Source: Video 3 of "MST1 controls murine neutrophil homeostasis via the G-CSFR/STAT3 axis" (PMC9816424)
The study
The authors compare wild-type mice with mice lacking the kinase MST1, and test what MST1 does in neutrophil homeostasis and in the response to the cytokine G-CSF. Part of the work is live two-photon imaging of the bone marrow through the exposed skull bone of anaesthetised mice.

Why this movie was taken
It shows the skull bone marrow of an Mst1-/- Lyz2-eGFP mouse, filmed from 2 hours after an intravenous injection of 2.5 µg G-CSF. Companion movies show an unstimulated and a G-CSF-stimulated Lyz2-eGFP control mouse. Green is eGFP from the Lyz2 neutrophil reporter; red is QTracker 705, injected intravenously to show the marrow vessels. Single panel; each frame is a projection of 12 z-planes (4 µm steps). The methods give 15 s intervals, and the legend gives a total of 30 min; no clock is printed. Scale bar 50 µm.

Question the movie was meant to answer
How do the green cells behave in the marrow and in relation to the vessel after G-CSF when MST1 is absent?

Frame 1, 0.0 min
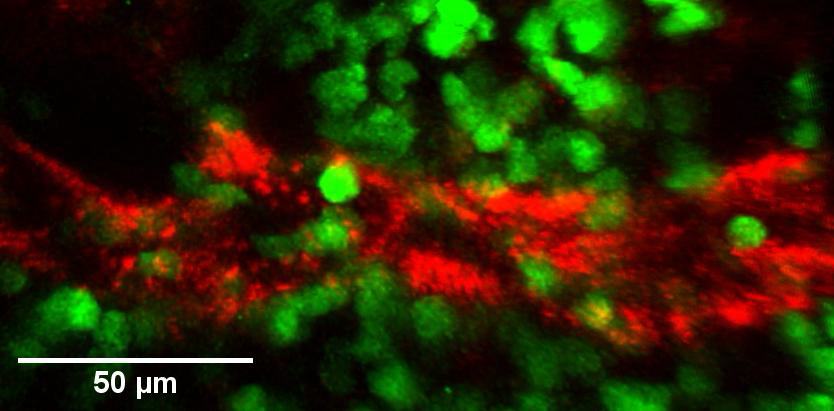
The system is a sinusoid running through skull marrow, flanked by neutrophils that the marrow makes, stores and releases. Lyz2-eGFP marks these myeloid cells, and in other work its signal rises with neutrophil maturation, so the dim and bright cells here probably span several stages; some dim cells may be monocytes or macrophages. Normally, stromal CXCL12 acting on CXCR4 retains neutrophils. G-CSF weakens that hold and favours CXCR2-driven exit, so mature cells crawl to the thin sinusoidal wall, cross it and leave with the blood. MST1 supports integrin trafficking and vessel-wall penetration by neutrophils in other settings, so the movie asks which step, if any, falters without it.

Two hours after G-CSF, the marrow still holds many neutrophils, densely clustered along one side of the sinusoid and looser on the other. Some are elongated, suggesting crawling, but one frame cannot show motility. A very bright, rounded cell about 8–9 µm across sits at the vessel margin, and another round cell overlaps the vessel farther along. Either could be adherent, crossing or already inside, because the depth projection also superimposes cells above or below the lumen. QTracker is patchy, with puncta near the bright cell that may be tracer taken up by endothelium or phagocytes.

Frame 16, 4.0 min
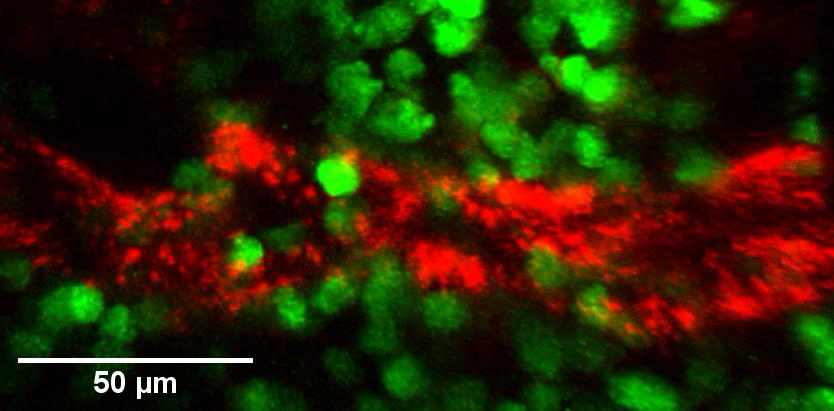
Neutrophils in and on the sinusoid already move at different speeds, and those whose steps can be followed go the same way. The round cell noted earlier has left its place by 0.3 min, and others show for a frame or two, as fits cells carried by blood. Slower ones can be followed: a dim cell along the margin facing the dense cluster creeps about 6 µm from 0.8 to 1.9 min, and a tracer-overlapping cell moves about 10 µm from 2.1 to 3.5 min. Speeds of 6–8 µm per minute fit slow rolling or crawling, so these cells grip the endothelium without MST1. The shared direction is probably that of blood flow. A new round cell lies over the upstream stretch at 4.0 min.

The marrow neutrophils mostly hold their positions while remodelling their shape. One elongated bright cell rounds up against its neighbour by about 1.3 min, and others shift only a few micrometres, so their cytoskeleton is active but yields little net travel. The very bright cell at the vessel margin moves barely 1–2 µm, indicating firm adhesion or arrest at the wall. No crossing is visible. Whether MST1 loss causes this limited progress needs the control movies.

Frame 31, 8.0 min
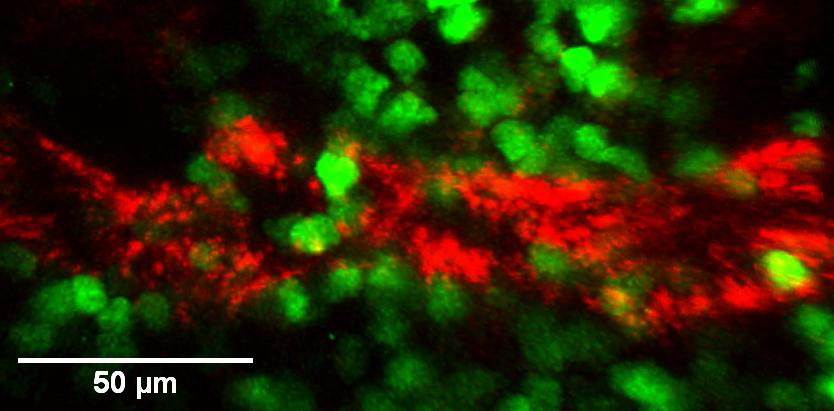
Neutrophils inside the sinusoid now seem to alternate between holding the endothelium and being swept along. The round cell over the upstream stretch creeps only about 2 µm from 4.0 to 4.8 min. A matching cell is then about 15 µm farther downstream at 5.0 min and another 9 µm on at 5.3 min, where it creeps about 3 µm by 6.6 min. At 6.9, 7.2, 7.4 and 7.7 min matching cells lie in lengthening steps downstream, the last near the edge of the imaged field, where one slows again by 8.0 min. This could be one cell or several, but the sequence looks like a neutrophil that grips, lets go and accelerates in the blood, with slow phases that fit selectin- or integrin-mediated contact. Adhesion is therefore not abolished without MST1. Others pass quickly, including a pair seen only at 5.8 min.

The very bright wall cell remains attached but turns from round to angular, tapering toward a dim neighbour by 8.0 min. It is probably remodelling actin or probing, without visible crossing. Nearby marrow neutrophils retract lobes and shift only a few micrometres, so active shape change still yields little travel.

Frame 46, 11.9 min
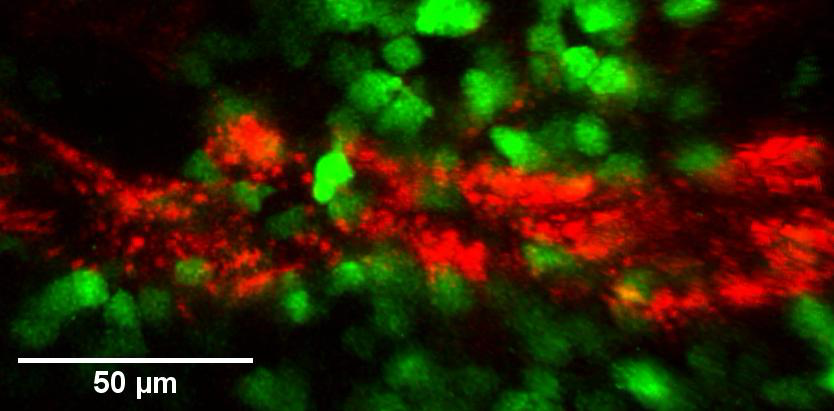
The anchored neutrophil at the sinusoid wall is now changing shape in a directed way. Its taper toward the lumen sharpens by 9.3 min, broadens from 10.6 min and ends as a rounded lobe joined to the main body by a slight waist at 11.9 min. The cell lengthens to about 11.5 µm and narrows to about 7 µm, while its centre advances only 1–2 µm. A cell squeezing through a narrow endothelial opening would look like this, but so would a crawling cell pushing out a lobe, and the projection cannot place the wall. Crossing is therefore possible but not shown.

Cells in the lumen keep turning over: the downstream round cell creeps about 3 µm by 8.5 min, then moves on out of the imaged field by 9.0 min, and bright cells show briefly in mid-vessel at 9.6–9.8 and again at 10.6 min. A tracer-overlapping cell near the anchored one also fades and leaves around 9.0–9.3 min, so contacts lasting about a minute can still be released.

In the marrow, two neighbours close their gap by 9.3 min and stay in contact, while others reshape nearly in place.

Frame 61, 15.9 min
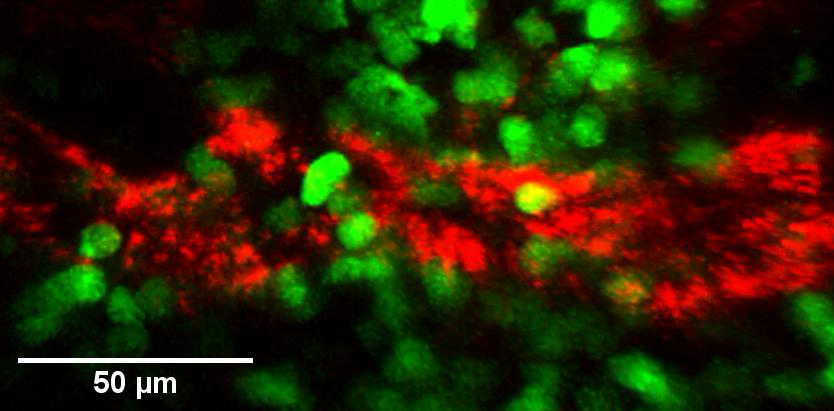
The sinusoid now shows contacts at several speeds. A dim neutrophil appears near one margin at the upstream end at 13.0 min, elongates, and crosses obliquely toward the opposite margin, about 14 µm in two minutes, before it rounds up and nearly stops by 15.1–15.4 min near marrow neutrophils there. Its path cuts across the direction other cells take, which fits crawling along the endothelium, so without MST1 some cells can still polarise and migrate. Slow rolling, or a swap between cells when several overlap at 14.1 min, is not excluded. Another round cell lingers below the anchored one from 12.5 to 15.4 min; by 15.7 min it has moved on several micrometres or been replaced.

Mid-vessel, bright cells are present from 14.3 to 15.1 min, with a tail or a second overlapping cell at 14.6 min, and are gone at 15.4 min; another is there by 15.7 min, consistent with flow-driven turnover.

The anchored neutrophil absorbs its lobe into a smooth, elongated body about 13 µm long by 15.9 min. Its centre has moved roughly 2 µm farther toward the lumen and about 6 µm since the start, so it is creeping slowly along its long axis rather than only probing in place. No completed crossing is shown. Marrow neighbours still mainly reshape.

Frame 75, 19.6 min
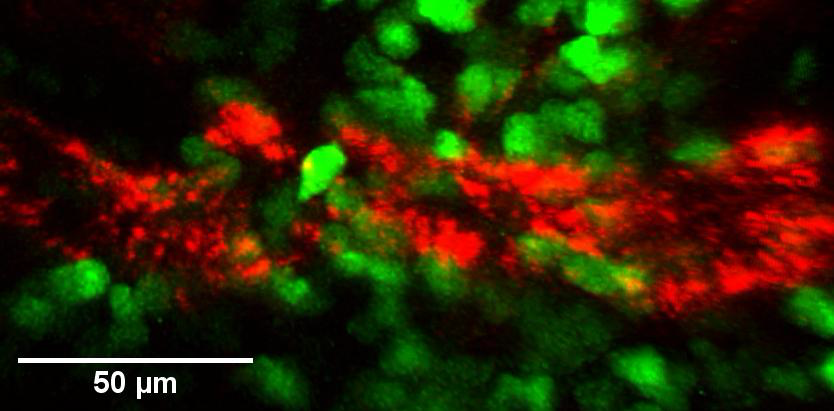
A neutrophil has settled at the sinusoid margin facing the dense marrow cluster, and it stays. Where only a dim, flattened cell overlapped the tracer until 17.3 min, a compact bright body about 6 µm across appears at 17.8 min and brightens nearly in place through 19.6 min. It could be a cell gathering itself as it crosses the wall, in either direction, or a circulating cell that arrested. The projection cannot decide, so crossing without MST1 remains possible but unproven.

Other contacts end: the round cell below the anchored one leaves by 17.3 min. The cell that crossed the upstream end flattens beside a bright marrow neutrophil at the far margin by 16.7 min, then rounds up, dims and is gone by 19.4 min. It held there about four minutes and either let go or moved out of the imaged depth. Mid-vessel cells appear at 17.0–17.3 and 18.3 min, then vanish. The long streak at 19.6 min is probably several cells, or one moving during the z-stack.

The anchored neutrophil re-forms a pointed end toward the lumen without further net travel, supporting repeated probing. In the marrow, a cleft opens between two clustered cells, with little displacement.

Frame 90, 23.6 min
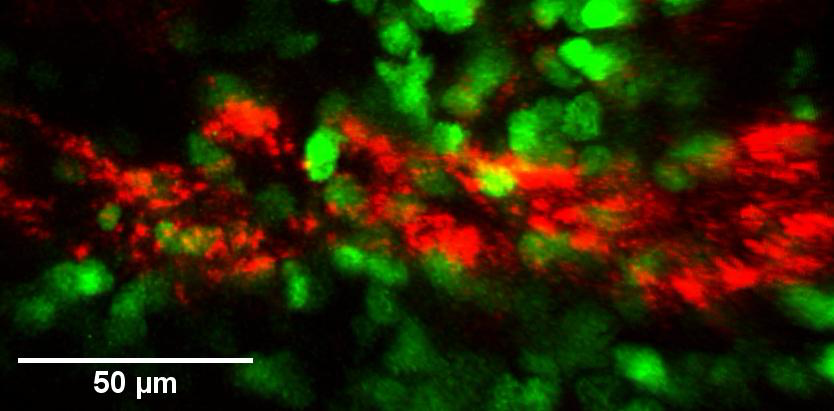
Neutrophils keep passing through the sinusoid while those at its wall hold on. The long streak is gone by 19.9 min, confirming a transient object. From 21.2 min, a small dim round cell upstream of the anchored cell creeps about 8 µm by 23.1 min, and several more have joined it by 22.8 min. A downstream speed of about 4 µm per minute fits slow rolling or crawling along the endothelium. A round cell lies just below the compact margin cell at 23.1 min, and a bright, tracer-overlapping one is about 9 µm farther along beside the marrow cluster at 23.6 min, probably one cell in transit. The compact margin cell is still in place about 13 µm away, so the newcomer is not that cell detaching and probably came with the blood.

That margin cell has now stayed nearly six minutes, favouring firm arrest over a quick crossing. The anchored neutrophil retracts its point by about 22 min, slims and draws its centre back about 2 µm toward the marrow, so its advance is being reversed.

In the marrow, a broad neutrophil gathers into one body, then extends two protrusions away from the vessel by 23.6 min. The cleft I described may therefore have lain between lobes of one cell. Without MST1 it can still form protrusions, but they produce little travel.

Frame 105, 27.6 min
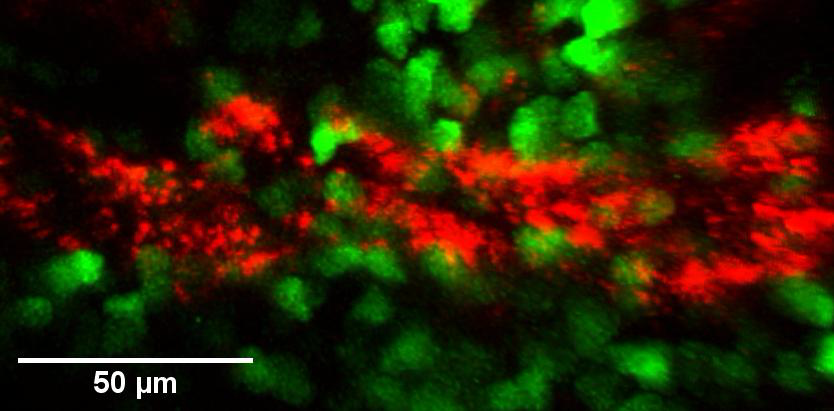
The anchored neutrophil now polarises in a new direction. It narrows, then by 26.3 min sends a protrusion sideways from its end nearer the dense marrow cluster. By 27.6 min this reaches about 5–6 µm over the tracer-lined margin while the opposite end draws in. Actin-driven extension with rear contraction would do this, so the cell is more likely repositioning than merely holding on. A large dim lobe beside it at 26.5 min lasts one frame and is probably another cell passing. The anchored cell could be crawling along the wall or threading through it; the projection cannot show which, and most of the body has not followed.

In the lumen, the small dim cells gathered upstream do not simply leave: one or more creep on toward the anchored cell, about 11 µm from 24.2 to 25.5 min, and pause beside another round cell until 26.0 min. A very bright round cell is there at 26.3 min and gone by 26.5 min. This fits slow rolling or crawling, pausing and release into the flow.

The compact margin cell has stayed nearly ten minutes, strengthening the case for arrest. In the marrow, the branched neutrophil pulls in its protrusions and becomes a compact column, again without much travel.

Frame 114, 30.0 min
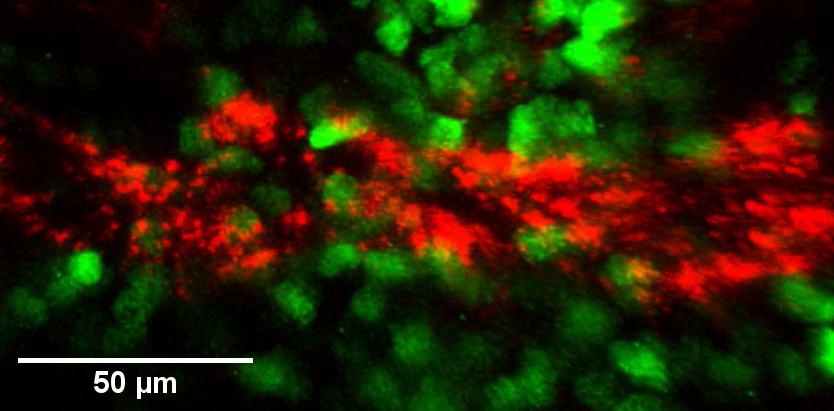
The anchored neutrophil completes its turn without leaving. Its lower end draws in by 28.4 min, and from 28.7 min the body lines up behind the protrusion made earlier over the tracer-lined margin. That supports repositioning by front extension and rear contraction, with the centre now back within about 3 µm of where it began. Its bright footprint has shrunk to about 40 µm², roughly half its mid-movie size, while the dim front over the tracer persists. Part of the cell may therefore have moved beneath the tracer or out of the imaged depth, which keeps threading through the wall possible but unproven. The compact margin cell becomes more angular but stays put, now for about 12 minutes.

Beside the marrow cluster, two neutrophils close the gap between them by about 29 min, perhaps by spreading against each other. The compact column loosens into a lobed shape and shifts about 4 µm.

In the lumen, a round cell is gone by 28.1 min, while a dim one appears farther along by 28.4 min and lingers, and another is clear at 30.0 min.

Over 30 minutes, these MST1-deficient neutrophils contacted endothelium, adhered, crept, polarised and reshaped, but none clearly crossed. Weak conversion of protrusion into transmigration is plausible, but this movie alone cannot show that MST1 loss is responsible.

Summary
Marrow stores neutrophils beside thin-walled sinusoids. In other work, G-CSF loosens CXCL12–CXCR4 retention, so mature cells crawl to the endothelium, cross it and leave in the blood. From two hours after G-CSF, this MST1-deficient marrow stayed densely populated for 30 minutes. Once the slow drift of the tissue (about 8 µm) is allowed for, its neutrophils rounded up, extended and retracted lobes, and mostly shifted only a few micrometres. Many cells over the lumen turned over within tens of seconds, probably carried by blood. Others crept, mostly in the same direction, at about 4–8 µm per minute (0.8–3.5, 21.2–25.5 min), and one sequence looked like grip, release and acceleration (4.0–7.7 min). One dim cell crossed obliquely about 14 µm (13.0–15.1 min), held at the far margin for about four minutes and was gone by 19.4 min.

Two cells at the wall were more stable. A very bright one present from the start elongated to about 13 µm and crept about 6 µm by 15.9 min, drew back from about 20 min, then extended along or through the margin from 26.3 min and realigned by 30.0 min, near where it began. Another appeared beside the marrow cluster at 17.8 min and stayed. Neither clearly crossed.

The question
The movie answers partly. After G-CSF without MST1, marrow neutrophils remain active in shape but travel little. Those at the sinusoid can contact, adhere, creep and polarise, yet I saw no unequivocal crossing. The 0.0, 8.0, 15.9, 23.6 and 30.0 min frames show the anchored cell advancing and returning; 17.8–30.0 min show the second wall cell holding; 4.0–8.0 min show luminal contacts.

The companion movies help. In the stimulated control, marrow neutrophils elongate, bend and change places far more: over 8 minutes the pattern of cells keeps a correlation of about 0.4–0.5 with itself, against about 0.7 here and 0.9 in the unstimulated control. So G-CSF-associated motility in marrow looks weaker, though not absent, without MST1. This is one field per condition, so it is suggestive only. It fits inefficient mobilisation, with adhesion and protrusion at least partly intact. It does not prove a crossing defect: the projection cannot separate cells inside, within or outside the wall, and crossings may be rare in 30 minutes.

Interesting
1. The anchored neutrophil repeatedly protrudes, advances half a cell length and returns. It may fail to stabilise a leading edge, release its rear or push its nucleus through the wall. In other work, loss of MST1 keeps neutrophils from penetrating the perivascular basement membrane [PMC10761064]. The excursion with little net travel is well supported; the cause is a guess. Test with labelled endothelium and basement membrane, a nuclear dye and finer z-steps, comparing dwell and crossing times with controls.

2. Wall contacts range from under a minute to the whole movie. This could reflect different integrin activation, maturation or local endothelial adhesiveness. I am fairly sure of the range, less sure which cells are luminal. Test with faster imaging, maturation markers and selectin or integrin blockade.

3. A dim cell overlapping tracer just on the lumen side of the anchored cell, and another near the margin away from the dense cluster, persist at nearly the same sites from 0.0 to 30.0 min. They could be Lyz2-positive perivascular macrophages taking up tracer, or merely neutrophils superimposed on it. Confidence is low. Test single z-planes, F4/80 or CD169 staining, and tracer uptake by flow cytometry.

